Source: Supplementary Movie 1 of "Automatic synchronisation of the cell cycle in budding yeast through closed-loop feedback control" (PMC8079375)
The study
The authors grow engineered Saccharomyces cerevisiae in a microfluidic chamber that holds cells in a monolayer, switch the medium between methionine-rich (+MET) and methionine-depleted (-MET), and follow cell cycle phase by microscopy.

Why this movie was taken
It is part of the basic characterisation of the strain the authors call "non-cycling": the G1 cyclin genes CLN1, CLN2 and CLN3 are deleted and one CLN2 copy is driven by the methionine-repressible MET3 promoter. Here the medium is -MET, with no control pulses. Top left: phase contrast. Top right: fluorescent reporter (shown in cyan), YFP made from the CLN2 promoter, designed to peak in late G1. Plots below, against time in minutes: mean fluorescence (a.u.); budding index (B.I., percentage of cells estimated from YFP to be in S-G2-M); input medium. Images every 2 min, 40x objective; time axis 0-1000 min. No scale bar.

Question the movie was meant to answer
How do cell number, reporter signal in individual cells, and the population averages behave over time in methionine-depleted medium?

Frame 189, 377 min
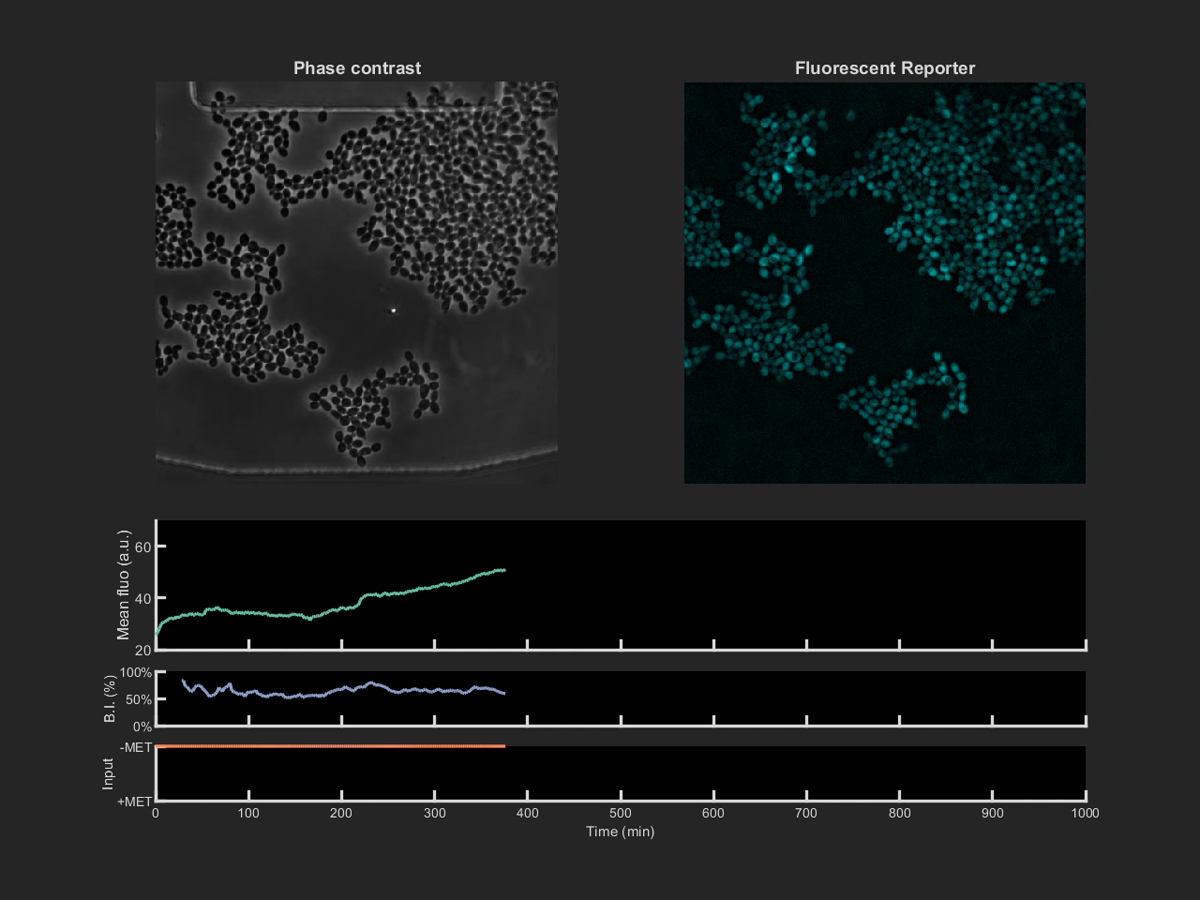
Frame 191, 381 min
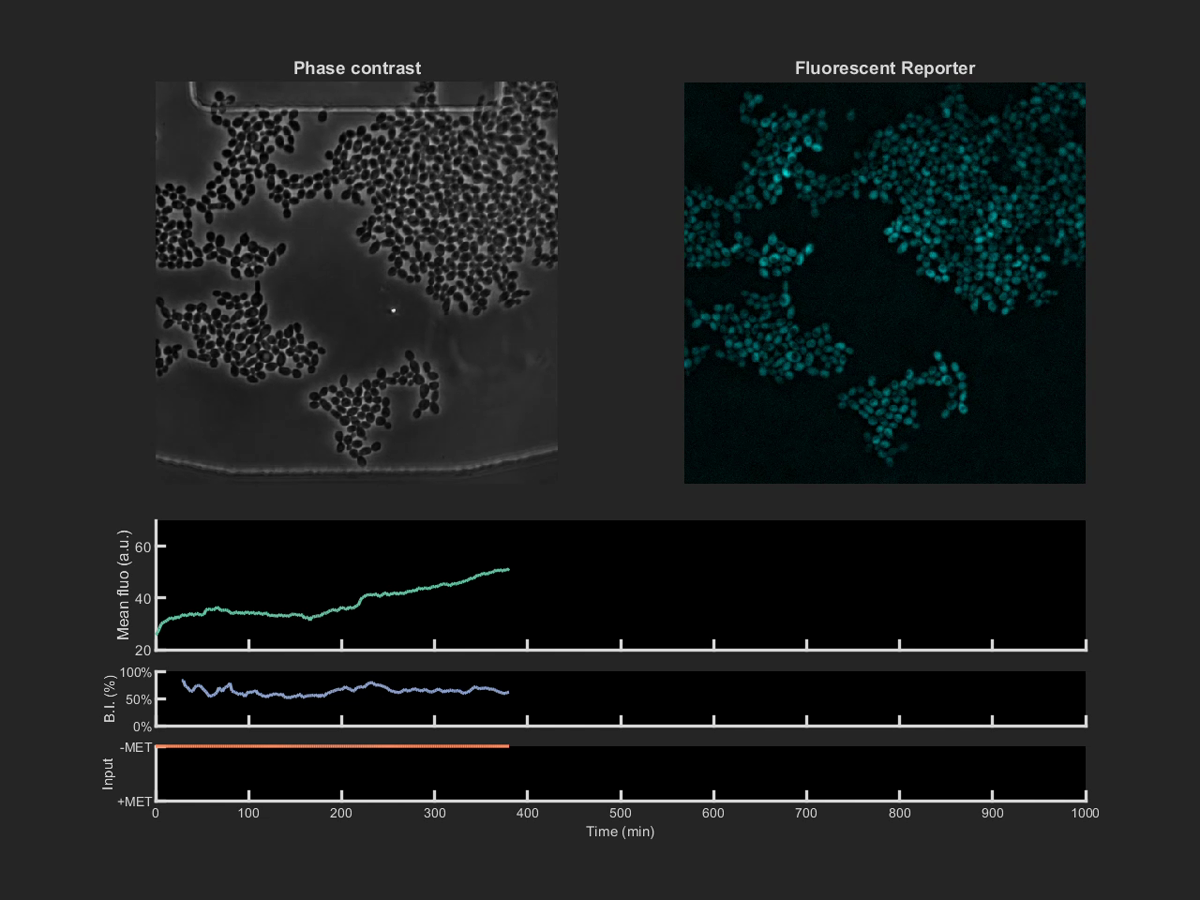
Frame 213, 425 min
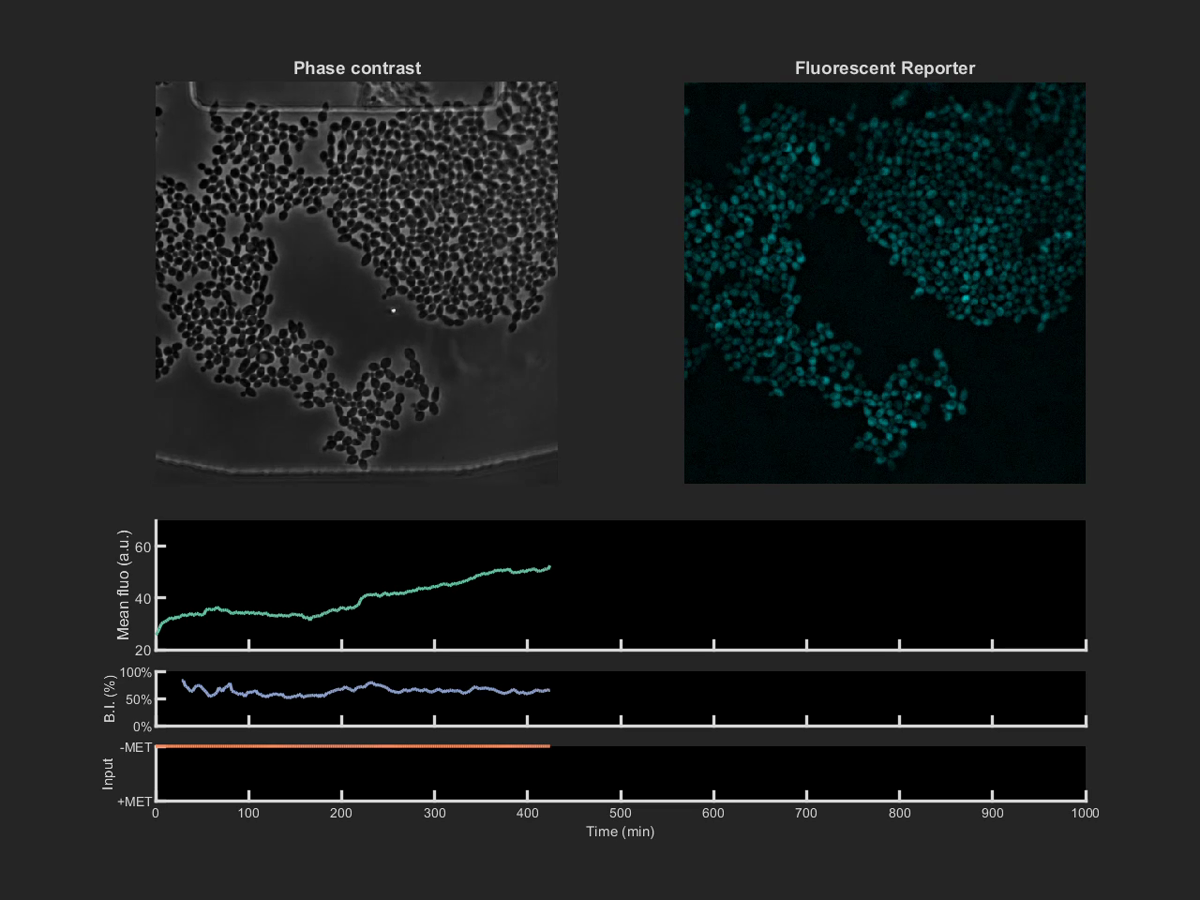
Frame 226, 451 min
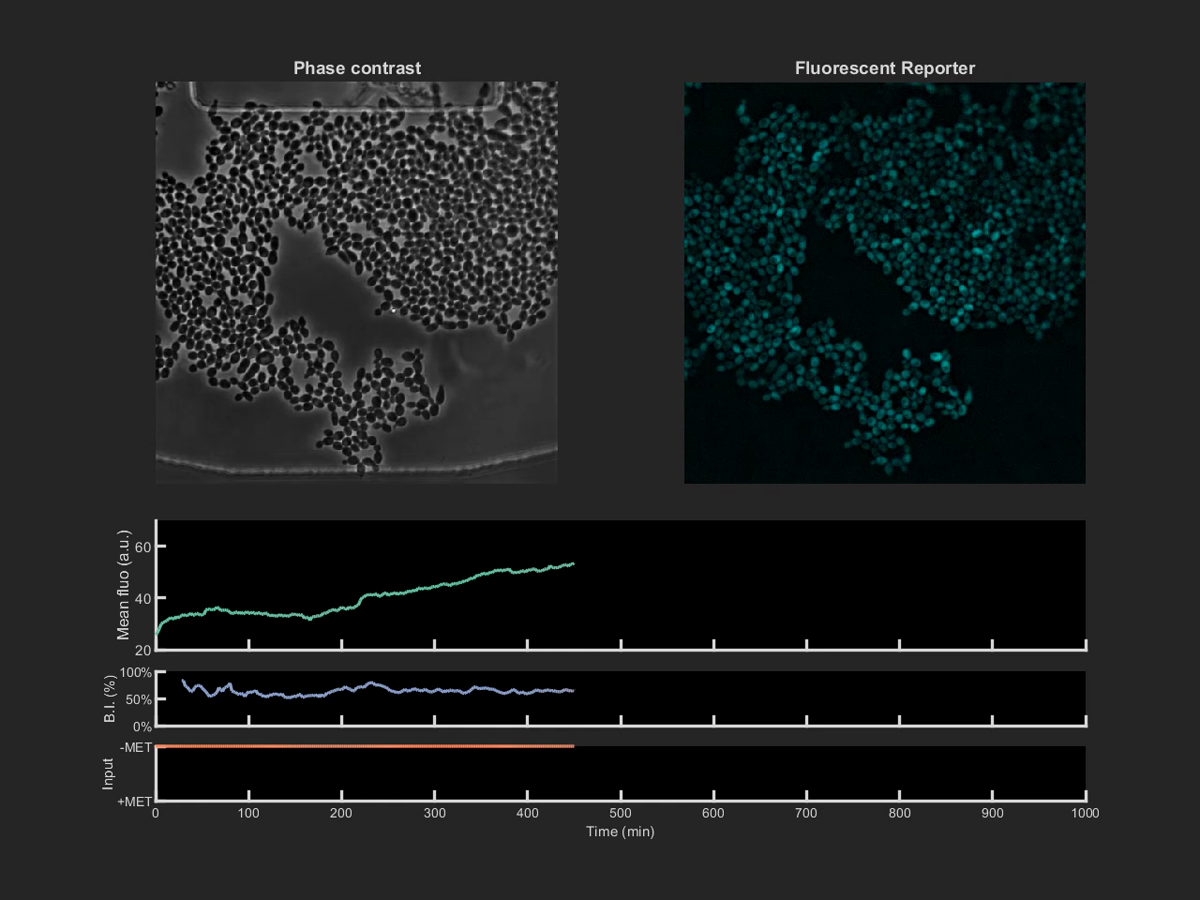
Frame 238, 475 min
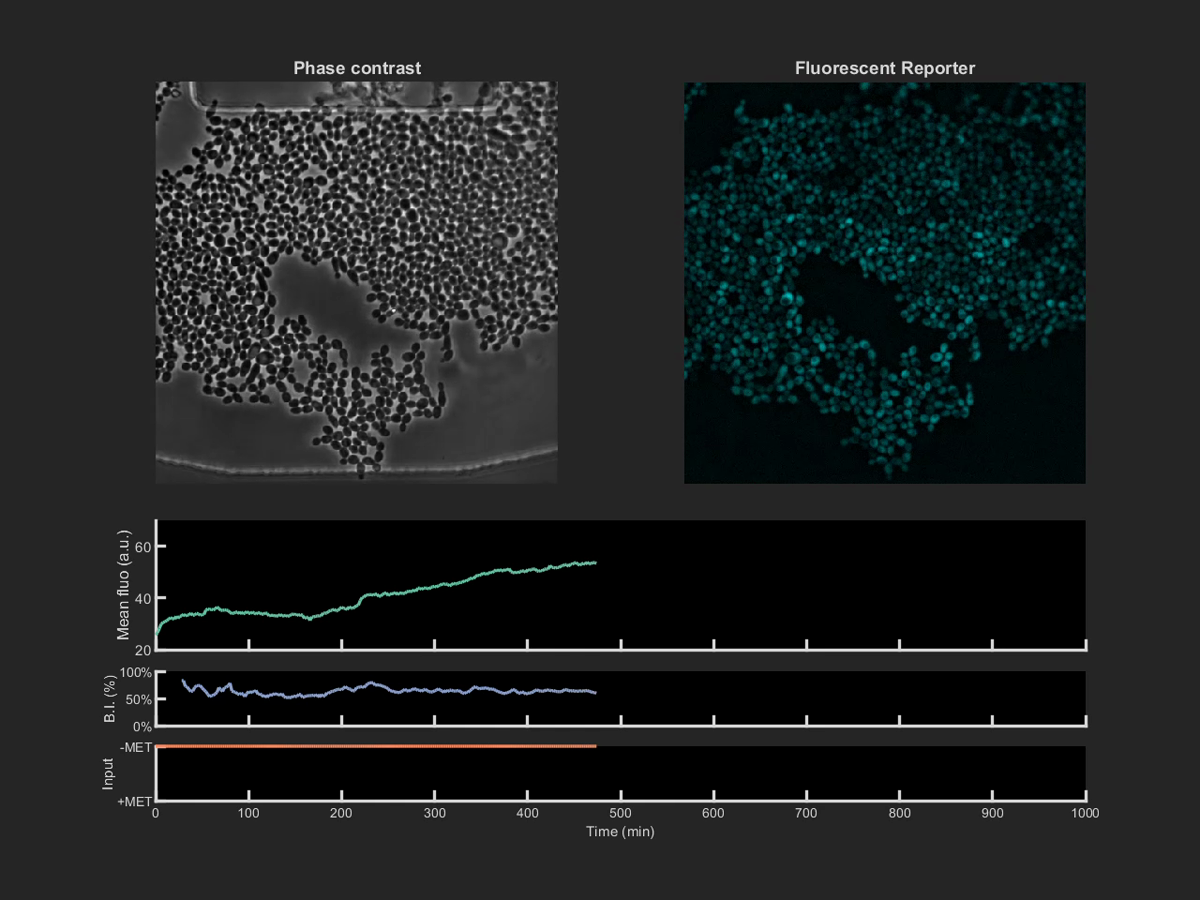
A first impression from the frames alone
A single unbudded, YFP-dark cell keeps enlarging for about 10 hours despite continuous -MET. Seen: this round cell stays unbudded in a YFP-dark spot while its diameter more than doubles around a pale centre, with growth slowing late. Established: yeast blocked before Start can keep enlarging. Inference: it fails Start although its neighbours, in the same medium, pass it repeatedly. Possible causes are loss or silencing of the MET3-CLN2 copy, cytoplasm dilution or vacuole expansion after a long delay, ageing, or a ploidy change. With CLN1, CLN2 and CLN3 deleted, there is no backup G1 cyclin, so one expression failure could be irreversible.

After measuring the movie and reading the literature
Mother and daughter yeast stop budding together
In medium that should keep this engineered yeast dividing, one mother cell and the bud it had just made (one traced pair) both stopped budding and lost their reporter signal, and the mother then swelled to about twice its diameter; why they stopped is not known.

What could not be tested comes first. The movie shows no nucleus, DNA, Whi5, cyclin or viability signal, so the stage at which this cell stopped, and why, cannot be settled from it.

The yeast here has lost all three G1 cyclins and lives on one CLN2 copy that is on when methionine is absent. In constant methionine-free medium every cell should divide. The first reader noticed one that did not, and that cell is real. It forms no visible bud after about frame 117, is clearly reporter-dark from frame 180, and swells around a pale centre. Its radius rises from 6.5 px at frame 192 to 12.0 at 368 and 12.8 at 480: twofold in diameter, fourfold in area, and mostly over by 740 min, so not ten hours of growth.

Traced back by eye it is one of two. It is a mother that budded at about frame 51; the bud became as large as its mother, the reporter faded in both, and neither was seen to bud again. Only the mother kept swelling: the daughter's fitted radius levels off near 6.2 px from frame 224. That two sisters stopped together hints at a defect present before they parted, but this is one pair.

Nor is it the only large cell. Cells of at least twice the median radius number 4/1119, 8/1082, 17/1072 and 19/995 at frames 300, 400, 450 and 500; about 13 of the last 19 are among the dimmest fifth. One enlarged dim cell later relit. Their cause is open. The cycling strain has 3/1150 at its last frame, but at matched crowding this equals the main movie (4/1119). The 75-min pulsed cells, which spend time in methionine, have fewer (10/1046), against a simple shortage of cyclin. Crowding or time may explain the late cells, though not the focal pair, which stalled at an open edge.

The best reading is a long G1 arrest with continued growth in the mother (about 50%). The authors' methionine-blocked cells look alike (Supplementary Fig. 1g), and this genotype is known to need Cln2 after each division (PMC2194624; PMC2797597). The main rivals are a mother-bud doublet arrested late in the cycle (about 25%), suggested by the long budded phase, and damaged progeny of a faulty division (about 15%), as in a top2 mutant (PMC6932922).

The paper reports swelling with methionine and describes methionine-free cells as cycling; I found no mention of drop-outs. What remains new is one mother-daughter pair that dropped out together in inducing medium. Clustering of large dark cells exceeded chance at one of three frames, which does not establish pairing as a rule.

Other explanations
1. Mitotic or cytokinesis arrest of a mother-bud doublet (about 25%). For: the bud equals or outgrows the mother, the budded phase is long, and the lobes stay adjacent for about 13 h. Against: a brighter line separates the lobes after about frame 136, and the fits leave a gap of 1.0-4.2 px (partly due to under-fitting). 2. Damaged or aneuploid progeny of a faulty division that has separated (about 15%): in PMC6932922 mother and daughter often fail to re-bud, live for hours and swell. It would explain both sisters stopping; untested here. 3. Loss or silencing of MET3-CLN2: a possible cause of the G1 reading, untested. The relighting of another enlarged cell shows only that the state is reversible in that cell. 4. Crowding or nutrient gradient: does not explain the focal pair, which stalled at an open edge beside bright neighbours, but may well explain the late rise of large cells, which tracks time and crowding. 5. Dead swollen corpse: under 5% for the mother up to about frame 370, because it grew steadily; not excluded for the mother after the plateau, nor for the daughter after about frame 224. 6. Focus or fitting artefact: under 2% for the mother. Frame 126 is a dim fluorescence frame and was not used. 7. Replicative ageing: mother's age unknown; unlikely alone because the daughter is newborn.

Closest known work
NEAREST, opened at passages: PMC2194624, the same genotype class (cln1,2,3 MET3pr-CLN2), which arrests in G1 without Cln2 after division and gets larger under slow pulses; it differs in that methionine causes the arrest. PMC2797597 (opened at passages): some cells of such a strain stay G1-blocked after a short Cln2 pulse; differs in pulse versus continuous induction. PMC6932922 (opened at passages): mother and daughter of a failed division both fail to re-bud and swell; differs in using a top2 mutant. PMC6386581 (opened at passages): oversized G1-arrested yeast induce the CLN2 promoter slowly and cycle poorly; differs in an imposed arrest. Abstract only: PMC6744273 (ageing cells arrest in G1 with low nuclear Cln3) and PMC3658268 (daughters arrest in low zinc while mothers divide). LEFT AS NEW: only that one mother-daughter pair dropped out together in inducing medium, without an imposed block.

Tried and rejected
Lone cell: rejected by back-tracking to frame 30, by eye. One-off event: rejected by circle detection. Shared swelling of both sisters: not supported by the fit of the daughter. Excess over the cycling strain: not present at matched crowding. Clustering of large dark cells: 1 of 3 frames only. Fewer large cells in 75-min pulses (10/1046) than in constant -MET (19/995), although the pulsed cells spend time in +MET: this goes against simple cyclin shortage as the cause of the class, with differences in colony history uncontrolled. Crowding as trigger of the focal pair: unlikely, open edge. Small cell near (520,228) as a bud of the daughter: moves off with a YFP-bright neighbour, so probably that cell's bud; if it were the daughter's, the daughter divided once more. A check's overlay crashed after printing its numbers and was redone in a check. The detector finds the focal cell at frames 400 and 500 (its positive control) but misses elongated large cells, so counts are lower bounds.

